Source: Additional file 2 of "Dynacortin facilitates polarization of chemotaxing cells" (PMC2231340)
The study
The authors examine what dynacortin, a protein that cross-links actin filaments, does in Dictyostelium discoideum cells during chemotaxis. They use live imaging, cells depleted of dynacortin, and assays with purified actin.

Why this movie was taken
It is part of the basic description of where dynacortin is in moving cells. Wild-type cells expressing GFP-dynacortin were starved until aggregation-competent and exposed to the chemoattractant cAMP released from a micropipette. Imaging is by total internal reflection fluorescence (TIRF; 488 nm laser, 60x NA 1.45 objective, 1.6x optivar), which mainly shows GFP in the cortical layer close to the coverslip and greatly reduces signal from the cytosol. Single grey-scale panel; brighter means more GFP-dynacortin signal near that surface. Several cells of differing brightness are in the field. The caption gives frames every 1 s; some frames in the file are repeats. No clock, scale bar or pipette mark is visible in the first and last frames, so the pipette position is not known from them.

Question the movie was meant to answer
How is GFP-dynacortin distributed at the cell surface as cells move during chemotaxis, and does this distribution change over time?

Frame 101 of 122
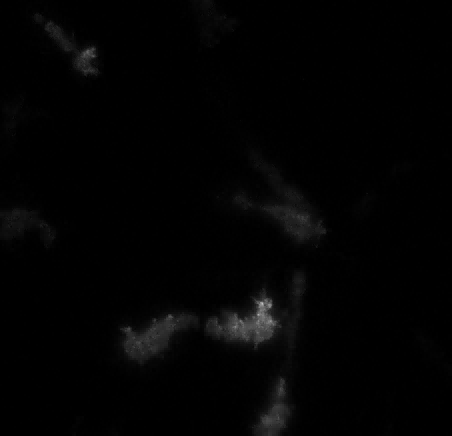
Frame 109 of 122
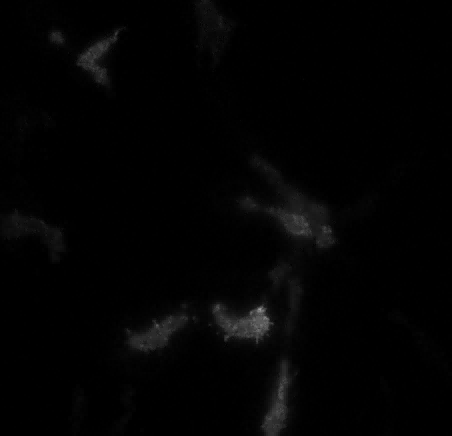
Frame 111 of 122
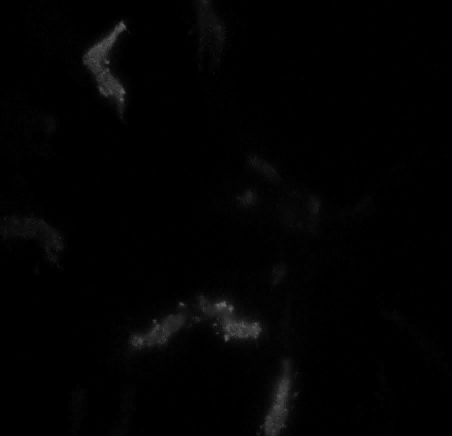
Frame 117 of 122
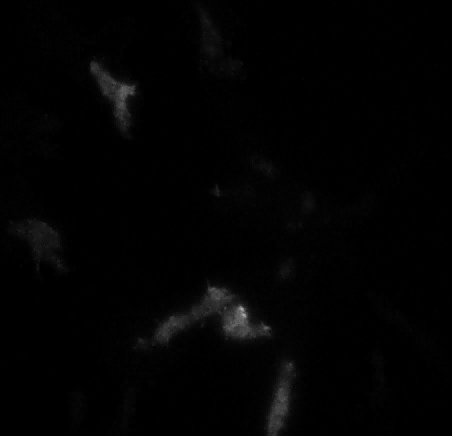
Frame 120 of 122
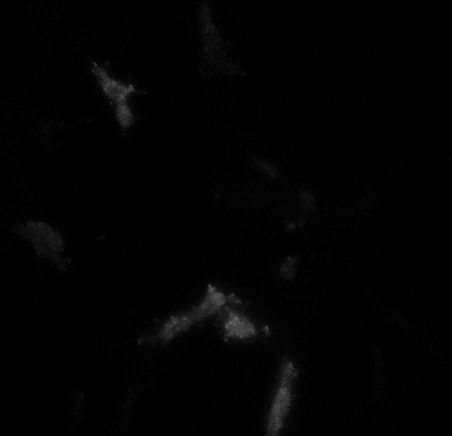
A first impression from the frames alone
Several cells lose substrate signal together within one or two frames. In the frames, the neighbour's body and front, the streak beside it and the thin contact below them fade between 109 and 111, and the brightest cell's footprint also dims and draws in on that side. The upper-left cell gains contact and the lower-edge cell stays bright, so a field-wide loss of light or focus is unlikely. Inference: crowded cells may climb over one another at the source. Alternatively, a sudden cAMP change could trigger a shared cringe-like contraction, a response known from uniform cAMP stimulation, or the pipette could have been moved and lifted them.

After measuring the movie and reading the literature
Three crowded cells lift their fronts off together
In one movie, about three crawling amoebae that had met at one spot, probably the chemical source, lost the signal of their fronts and bodies near the glass within two frames while two tails stayed; a local lift-off at the pipette is the likeliest cause, but the pipette cannot be seen and this was not tested.

The tests that would settle the cause, bright field, z-stacks or a visible pipette at these frames, cannot be run. What follows separates what is seen from what is inferred.

Seen. Starved Dictyostelium cells crawl toward a cAMP pipette that is invisible in this TIRF movie. By frame 104 several lie like spokes whose axes meet near x 314, y 228. Between frames 109 and 111, about three of 12 followed footprints lose most of their signal: the cluster head falls from 19.8 to 4.2 grey levels and the streak from 9.1 to 3.4, without recovery. The brightest cell loses a corner and the thin contact halves but survives. Four other cells hardly change and the upper-left one brightens. Sharpness, background and step-by-step change in unaffected cells rule against a field-wide focus change or splice; a true focus change at 79-84 blurs everything. By area this is the movie's largest local loss, but by fraction of cell area an event at 33 to 36 is larger.

Fronts go first and tails stay. With two centres near the meeting point, retention at frame 110 rises with distance; with a third, 295,220, it does not, and the best-fitting centre lies outside the cluster. I therefore withdraw my earlier claim that loss spreads from one point.

Inferred. A local lift-off at or near the pipette is likeliest, about 70% counting passive and active forms. Cells touch and pile at the tip in files 4 and 5 and Fig 2E, and the pipette moves in files 1 and 4. Fig 1C looks by eye like frame 33 turned 90 degrees; its dot implies the pipette moved about 130 px before this event.

Against. At frames 33 to 34 one cell, not visibly crowded, lost 73% of its signal in the same front-first way, so crowding is not needed. The far-right cell reaching the cluster does not fade, raised-cell haze was not found, and the upper-left gain is unexplained. A shared cringe fits poorly because neighbours do not respond, but it is not excluded.

Timing is uncertain: a 1 s interval would make the brightest cell move 33-47 um/min against 8.2 in Table 1, so two frames may last several seconds or more.

The passages read and Figs 1, 2 and 4 do not report the event. The nearest opened paper, PMC3547869, describes periodic, population-wide changes in cell-substrate distance. What remains new is one local event of untested cause, with 0 repeats in 5 other movies, so interest is low.

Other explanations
1. Shared cAMP-triggered cringe: about 8%. For: near-synchrony; collective substrate-distance changes are known (PMC3547869). Against: 4 followed cells hardly change and the upper-left gains; tails are spared; no recovery by the last frame.
2. cAMP cue removed as the pipette moved away, so fronts retract: about 8%. For: front-first loss, the bright cell's corner collapse and new front elsewhere. Against: bodies are lost too, and the far-right cell stays pointed the same way.
3. Independent, ordinary front-lifting or retraction in each cell, coinciding: about 6%. For: the one-cell event at 33 to 34. Against: three footprints in two frames.
4. Focus, illumination, TIRF-angle or tilt artefact: about 6%. A real focus change at 79-84 blurs all cells; absent here. A tilt lowering right-centre and raising upper left is not fully excluded, but cells between and beyond hold steady.
5. Splice or compression: about 2%. Frames distinct, unaffected cells change by normal amounts, loss lasts.

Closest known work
PMC3547869, opened by keyword passages: starved Dictyostelium change their cell-substrate distance together, seen by TIRF and impedance, with a period of about 6 min, and form clusters. Same: a collective change of TIRF signal in starved cells. Differs: field-wide, periodic, self-generated cAMP, cytosolic GFP. Left as new: only one local, front-first, tail-sparing loss in about three crowded cells, cause untested.
PMC4938087 and PMC7377449: search openings only, not opened; cAMP waves and adhesion, and strain-dependent adhesion.
Six searches showed no paper on TIRF loss at a cAMP pipette; this is a limited search of titles and abstracts. Piling of cells at the pipette is established knowledge and visible in files 4 and 5 and Fig 2E.

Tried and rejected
Field-wide dimming or defocus: not supported. Time gap or splice: not supported; jumps at 96>97 and 120>121 in faint cells look like re-encoding and were not used. Sideways drag: not supported, tails stay. Haze from raised cells: looked for, not found. Spread from one exact point: not robust; the ring order depends on the centre, so narrowed to fronts first. Repeat in file 3: none, one cell. Computer registration of Fig 1C: not possible, figure absent from the sandbox.

